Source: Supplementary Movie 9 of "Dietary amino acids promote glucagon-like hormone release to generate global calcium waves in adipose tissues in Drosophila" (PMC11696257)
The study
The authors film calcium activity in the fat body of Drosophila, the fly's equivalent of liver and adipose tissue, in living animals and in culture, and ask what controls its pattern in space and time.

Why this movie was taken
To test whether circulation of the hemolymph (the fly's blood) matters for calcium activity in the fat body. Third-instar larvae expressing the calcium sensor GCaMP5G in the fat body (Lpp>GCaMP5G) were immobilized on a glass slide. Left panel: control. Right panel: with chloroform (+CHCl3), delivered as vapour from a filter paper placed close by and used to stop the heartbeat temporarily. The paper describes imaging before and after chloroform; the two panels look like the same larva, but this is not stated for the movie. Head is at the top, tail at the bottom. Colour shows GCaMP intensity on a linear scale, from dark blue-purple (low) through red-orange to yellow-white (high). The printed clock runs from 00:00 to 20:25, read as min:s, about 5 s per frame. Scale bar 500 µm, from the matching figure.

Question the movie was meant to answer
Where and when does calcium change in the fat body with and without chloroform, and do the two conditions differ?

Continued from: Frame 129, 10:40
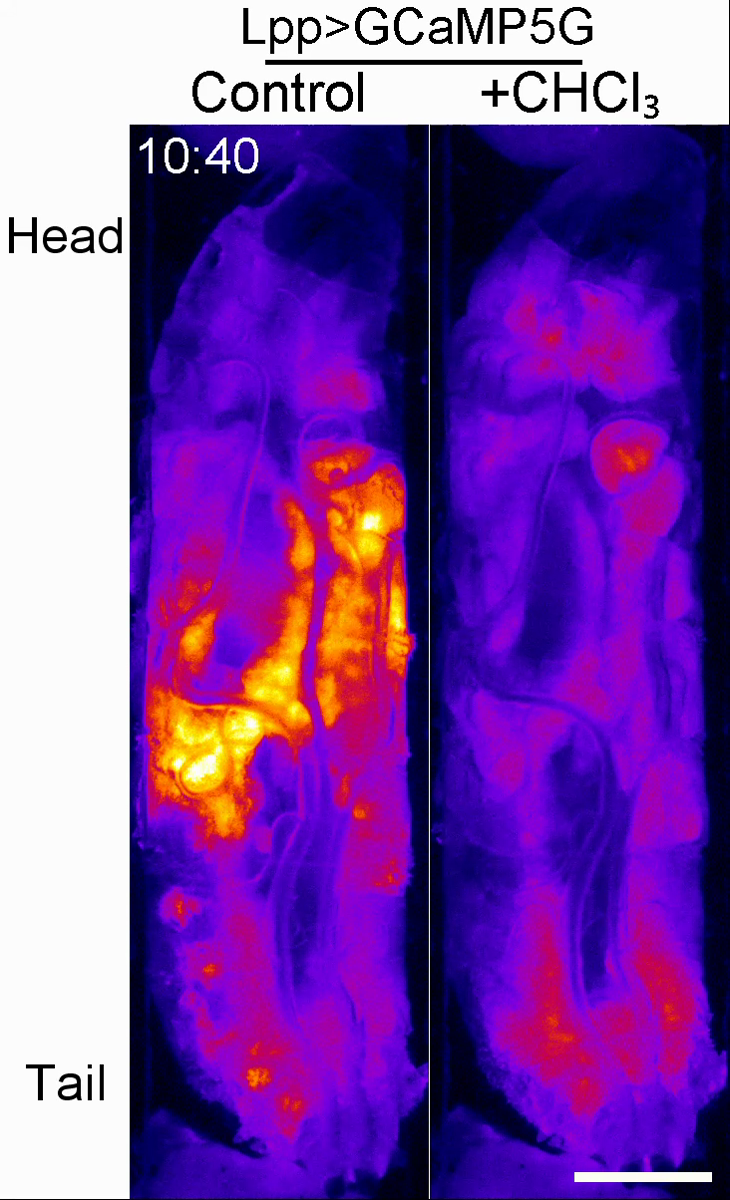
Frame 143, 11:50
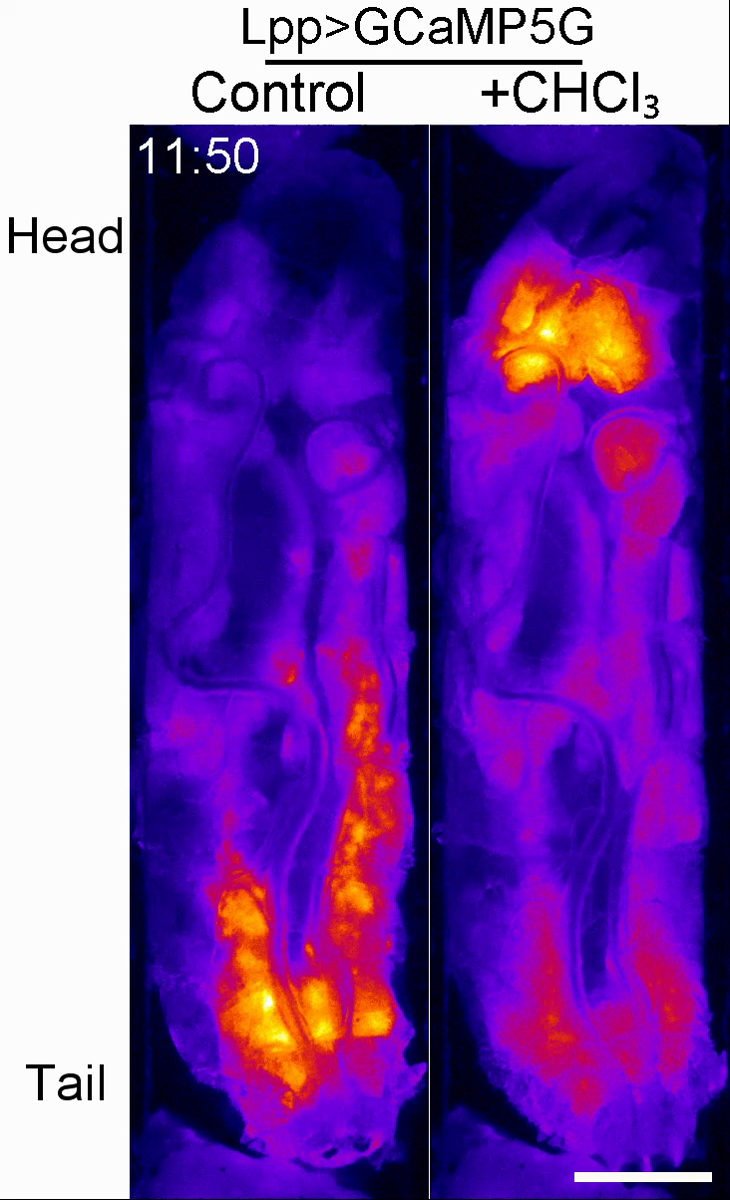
In the control, the fat body completes its third tailward episode, with the two sides still out of step. On the leading side, the scattered tail foci merge into broad activity by 11:05, then the mid-body recovers by about 11:40. On the other side, a further lateral segment fills between 10:50 and 11:05, faster than the earlier fronts. It already held active foci, so local starts probably joined. Tail activity also crosses the midline and nearly meets this lobe by 11:50. Recovery follows tailward at roughly 10 µm/s, and the quiet head has not restarted.

With chloroform, anterior adipocytes launch a strong event. Its focus, from about 10:50, lies in a lobe at the tailward edge of one side's anterior fat body, not at the head tip where control episodes mainly start. From there activity spreads headward and merges over the next minute with weakly raised cells on the other side. The rounded lobe and tail scarcely respond. This tempers my suggestion of impaired triggering: cells can still ignite and recruit neighbours locally, so failure between regions looks more important. Lost circulating cues or drug-weakened coupling could cause that.

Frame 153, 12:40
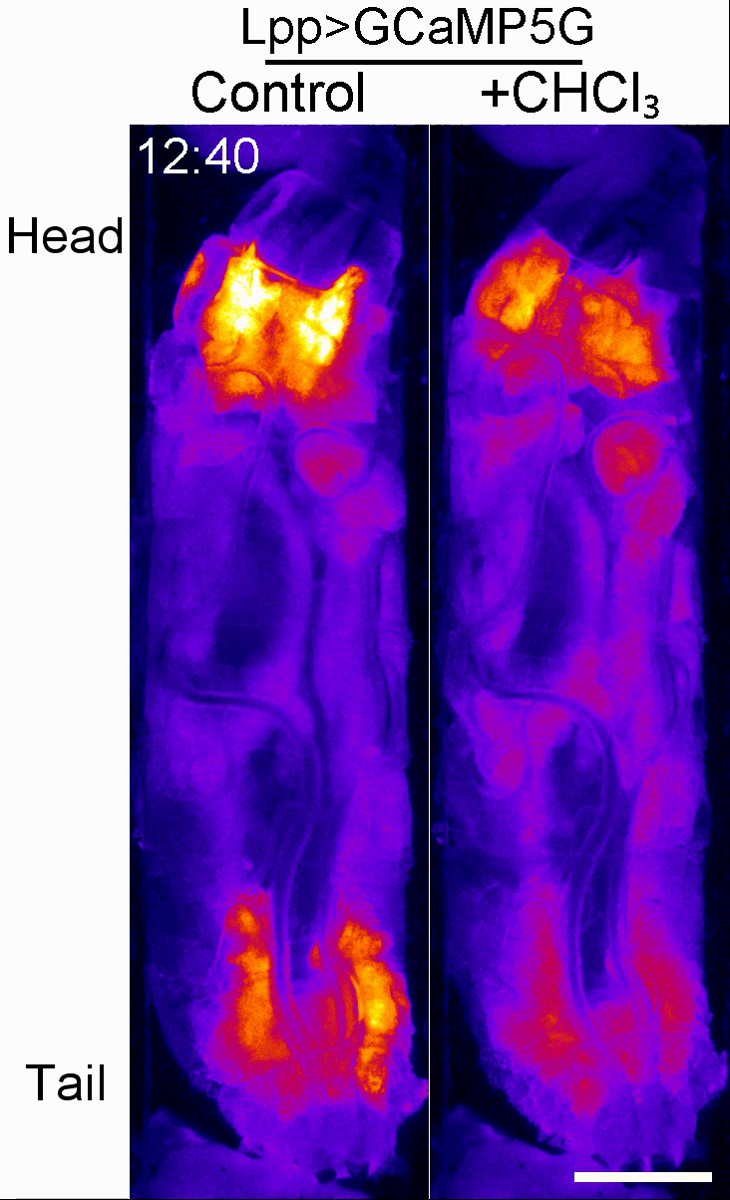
In the control, adipocytes in the most anterior fat body start a fourth episode before the third has cleared the tail. Headward groups on both sides brighten by 12:15 and grow tailward into broad activity by 12:40; the late head contraction may exaggerate its extent and brightness. Restarts near 03:30, 08:05 and 12:15 suggest a recovery cycle of about four and a half minutes. The near-simultaneous start could reflect a shared trigger or similar recovery times, even though later spread is out of step between sides. The long lateral lobe recovers tailward at roughly 20 µm/s, and the midline tail fades while both lateral tail regions stay active.

With chloroform, the anterior event wanes unevenly. On the side where it started, recovery runs headward at roughly 10-15 µm/s, so the active zone moves toward the head tip, the reverse of the control; on the other side the tailward cells outlast the headward ones. A patch just behind the starting lobe glows faintly from about 12:05, then fades, and neither side recruits the rounded lobe or mid-body. This strengthens the case for failure between regions, although its cause remains unresolved.

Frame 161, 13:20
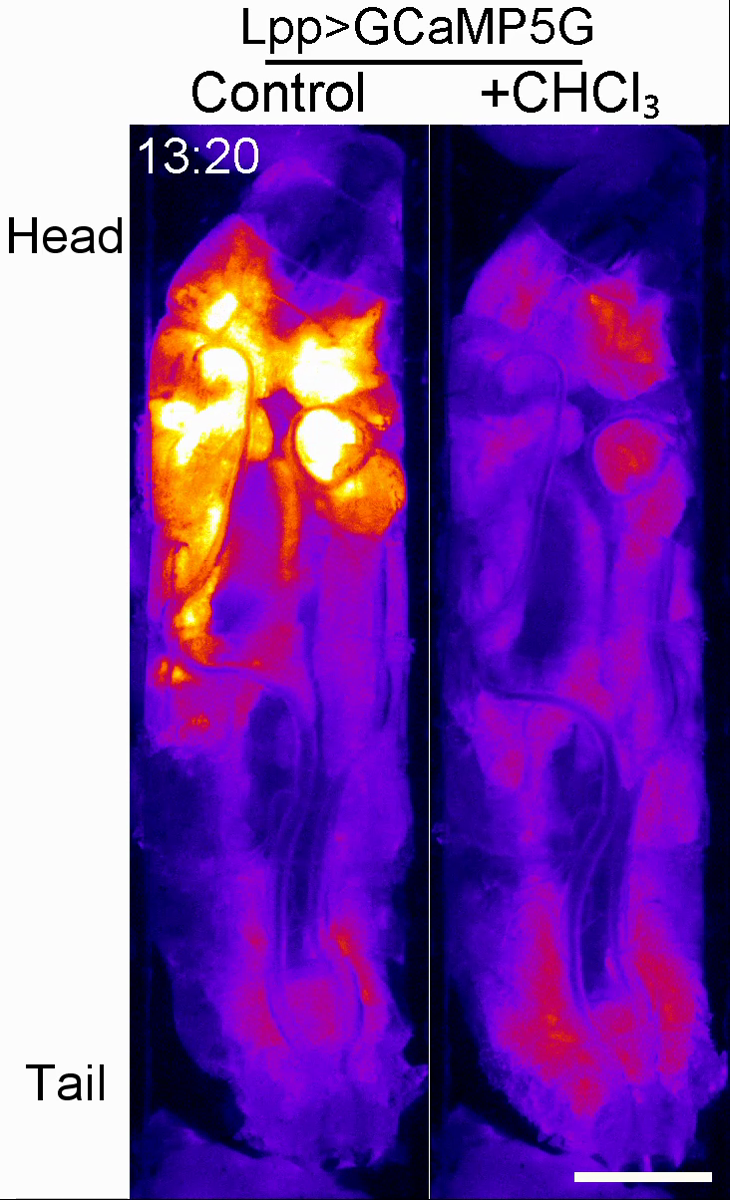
In the control, the fourth episode leaves the head and travels tailward while the tail recovers, with only a thin strip still raised by 13:20. One lateral lobe fills over nearly 1 mm from 12:45 to 13:20, close to 30 µm/s and somewhat faster than earlier fronts, though body movement adds error. Small groups of adipocytes fire ahead of the front from 12:55 and are absorbed by 13:15, again suggesting local starts joined by relay. The opposite rounded lobe ignites at a focus by 12:55, fills over about 20 s, and the lobe behind follows. The two sides thus leave the head almost together this time, so their mismatch is not fixed.

With chloroform, the anterior event dies away, almost completely on one side, without crossing into the rounded lobe, the boundary the control signal has just passed. Weak coupling or lost circulating cues could explain this, but that lobe's sustained elevation may also leave its cells refractory. The tail plateau persists.

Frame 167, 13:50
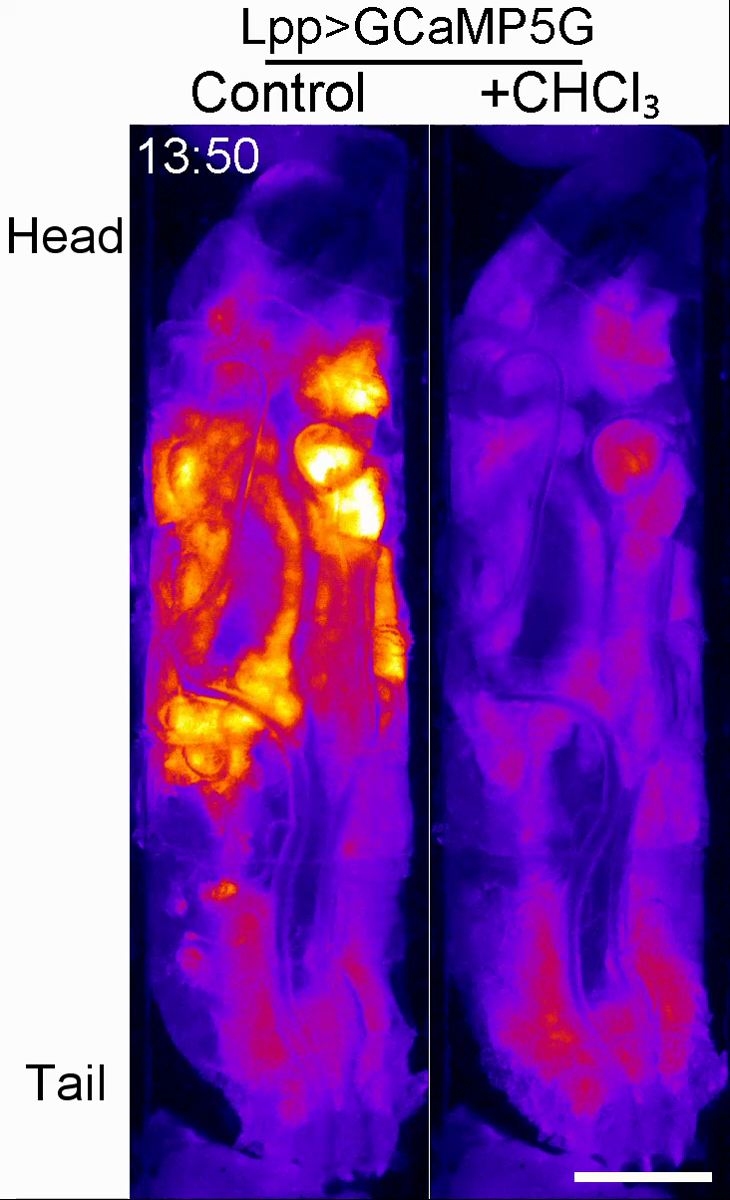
In the control, the fat body's fourth episode reaches the mid-body while adipocytes at the head recover, so a broad active zone again moves tailward with resting tissue behind it. On the leading side, head adipocytes fall nearly to baseline by 13:50 and the lateral lobe dims from its headward end, whereas the opposite anterior lobes stay high. The medial strip joins a mid-body patch by about 13:35, closing a ring of active tissue. On the trailing side, the lobe behind the rounded one peaks and the strips beyond it rise from 13:30.

The leading front slows from roughly 25 µm/s to near 5 µm/s after 13:30. The third episode also slowed in the mid-body, so weak coupling or less excitable cells there look more likely than chance. Small tail foci nevertheless fire from 13:40, hundreds of micrometres ahead, so again local starts or an unseen link may carry activity past the slow zone.

With chloroform, the last anterior activity decays further; the rounded lobe and tail plateau hold, and no region is newly recruited.

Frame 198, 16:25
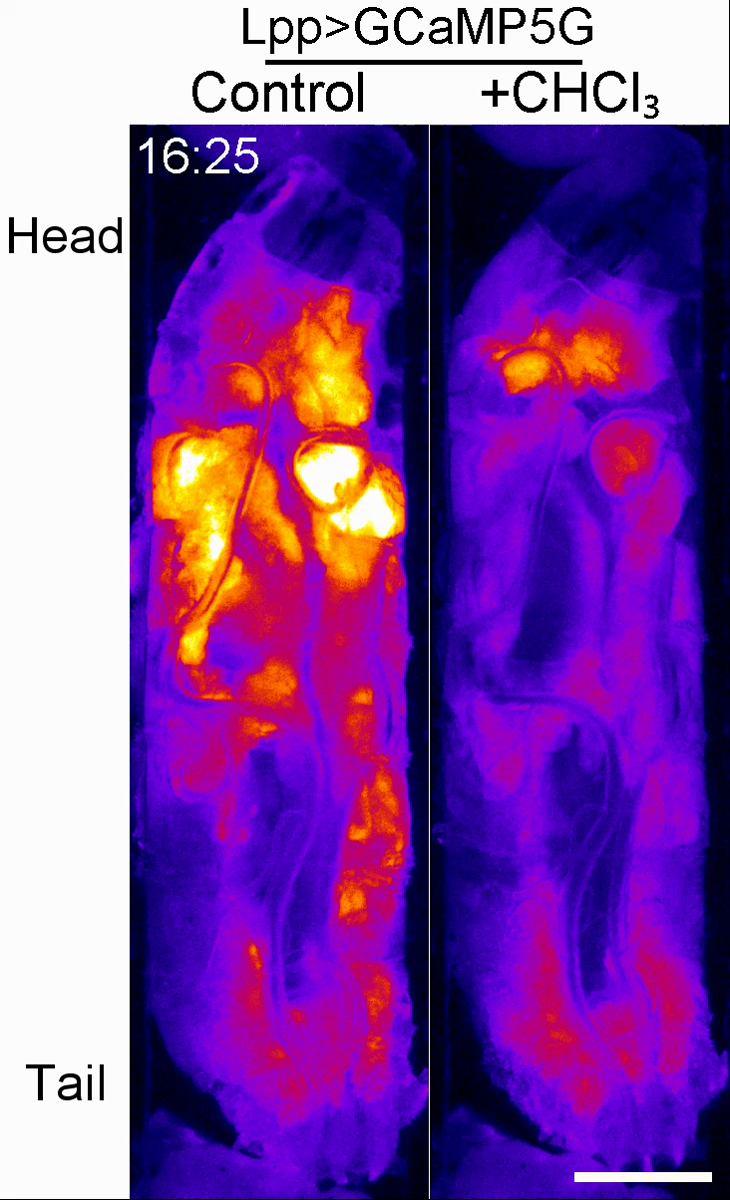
In the control, the fat body starts a fifth head episode by 14:40, only about two and a half minutes after the fourth, so my four-and-a-half-minute recovery cycle was too rigid. Head adipocytes can recover sooner, and the timing probably depends on when a trigger arrives too. The fourth episode is still running: its scattered tail foci merge and peak near 14:40, then fade, while its trailing side breaks into groups that drift tailward at roughly 5 µm/s. Two episodes thus occupy one side at once, separated by resting cells. The new activity starts on one side, recruits the opposite anterior and rounded lobes by 15:35, hesitates, then fills several hundred micrometres of lateral lobe between 16:00 and 16:25, near 30 µm/s.

With chloroform, a focus appears at about 15:55 within a few tens of micrometres of the spot that started the previous event five minutes earlier, and activity crosses to the other side by 16:25, roughly 15 µm/s if it is one front. The same group of adipocytes, or a fixed input to it, probably triggers both events. Local spread therefore looks near normal, yet the rounded lobe and tail plateau do not respond, so failure lies between regions.

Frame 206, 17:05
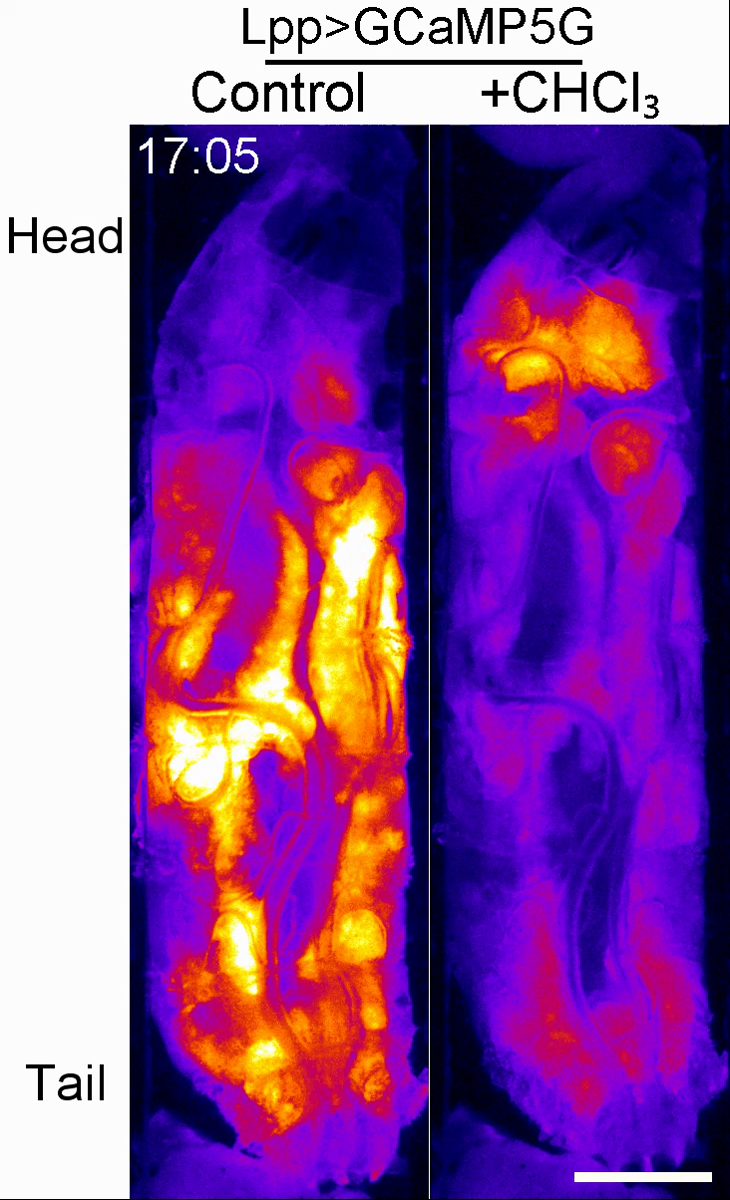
In the control, the fifth episode recruits nearly the whole fat body behind the head, while head adipocytes fall close to baseline. Activity fills about 600 µm of lateral lobe on the later side between 16:25 and 16:45, near 30 µm/s, helped by groups already active ahead. It also crosses the mid-body without the earlier pause, so that slow zone is not fixed. A small focus near the tail expands before the main front arrives, and the tail lobes ignite mainly from 16:50 to 17:05, again suggesting local starts. The fourth episode's residual groups on the later side are absorbed and brighten, so partly active cells are not fully refractory.

With chloroform, the anterior event strengthens, begins to creep headward on its starting side, and from about 16:45 slowly recruits a patch just tailward, roughly 5 µm/s. This softens my claim that failure lies between regions: passage is possible but slow and limited. The rounded lobe brightens only slightly, while the mid-body and tail do not respond, so weakened coupling or missing circulating cues both remain possible.

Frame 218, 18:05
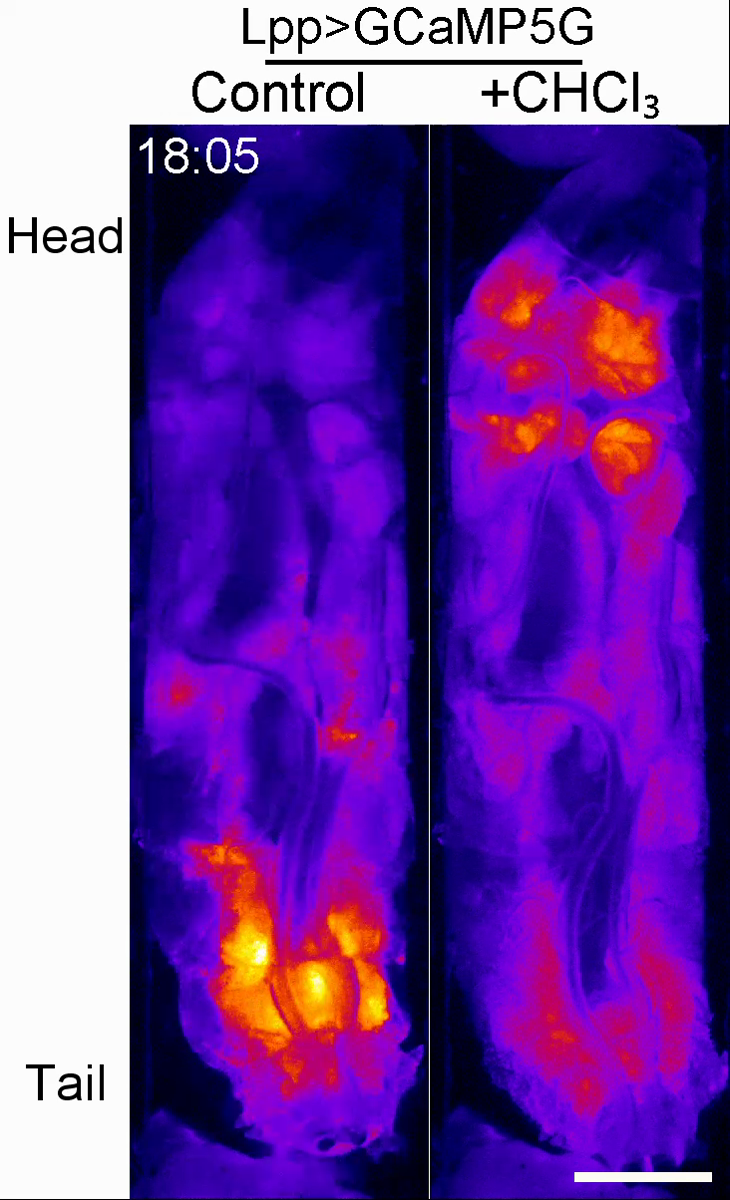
In the control, the fat body completes its fifth tailward episode. Tail adipocytes merge into broad activity, including the midline, peaking around 17:25-17:35 while the mid-body is already recovering. The later side's lateral lobe, which filled within about 20 s, also dims along most of its length together, breaking into patches by 17:55. Adipocytes there stay high for roughly a minute, so the fast, nearly shared recovery probably reflects their near-simultaneous start, with calcium pumps clearing each cell on its own schedule. The tail holds on longer. The head stays quiet, with no restart yet; a body contraction at 18:05 makes the last fading hard to judge.

With chloroform, the anterior event weakens and fragments from about 17:35. On its starting side the first lobe fades while cells nearer the head tip peak later, so activity again travels headward there, the reverse of the control. The patch just tailward persists and the rounded lobe brightens gradually. That lobe is therefore not fully refractory, as I had suggested, and weak input from neighbours or a slow local response could explain its rise. Mid-body and tail adipocytes still do not join, so slow passage stops there.

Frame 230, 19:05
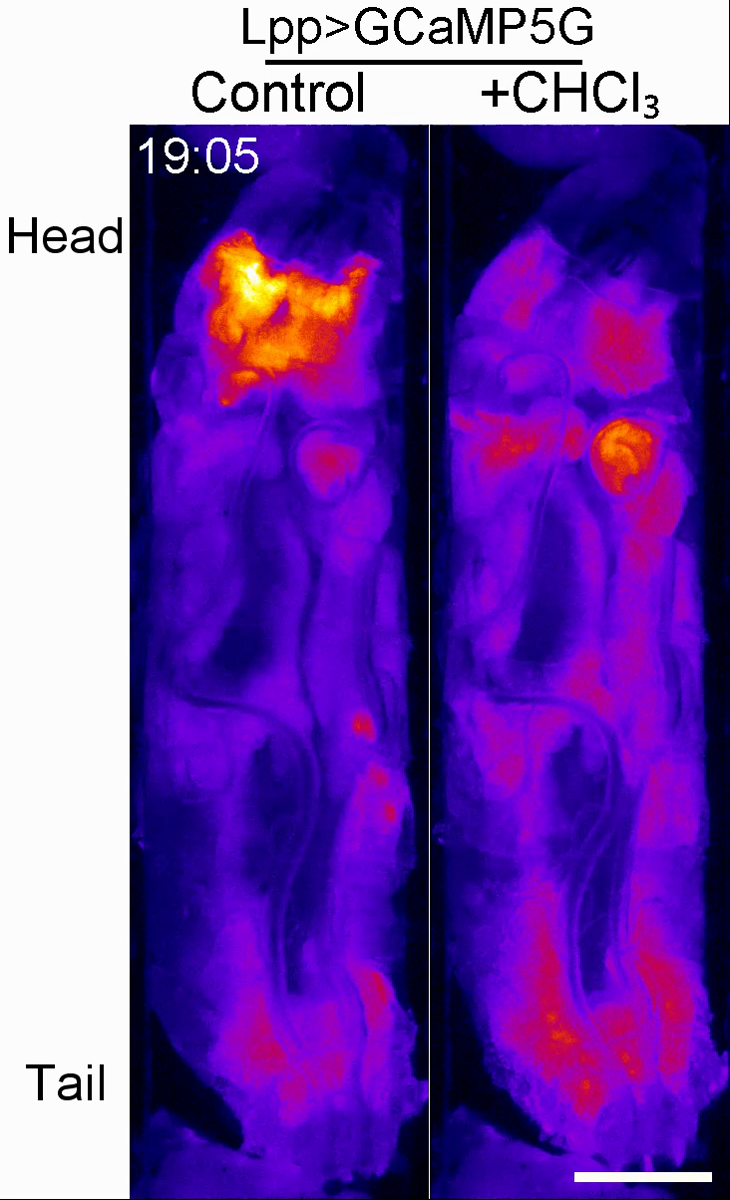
In the control, the fat body starts a sixth episode at the head, about four minutes after the fifth, once tail adipocytes have fallen most of the way back. A small group at the headward tip of one side lights by 18:35. Its neighbours and a second focus at the opposite tip follow by 18:55, and activity joins across both sides by 19:05, covering about 600 µm at roughly 20 µm/s. Two starting points plus rapid merging fit local triggers linked by relay. The rounded lobe brightens weakly from about 18:35, before head activity reaches it, so it probably has its own trigger. Meanwhile a few adipocyte groups left in the later lateral lobe move tailward at about 5 µm/s, a slow remnant like the fourth episode's.

With chloroform, the anterior event dies to a faint residue and the patch behind it weakens. The rounded lobe stays high and the tail plateau strengthens slightly, but the mid-body remains quiet. The slow passage therefore ended without body-length recruitment, whether from lost circulating cues or direct drug effects.

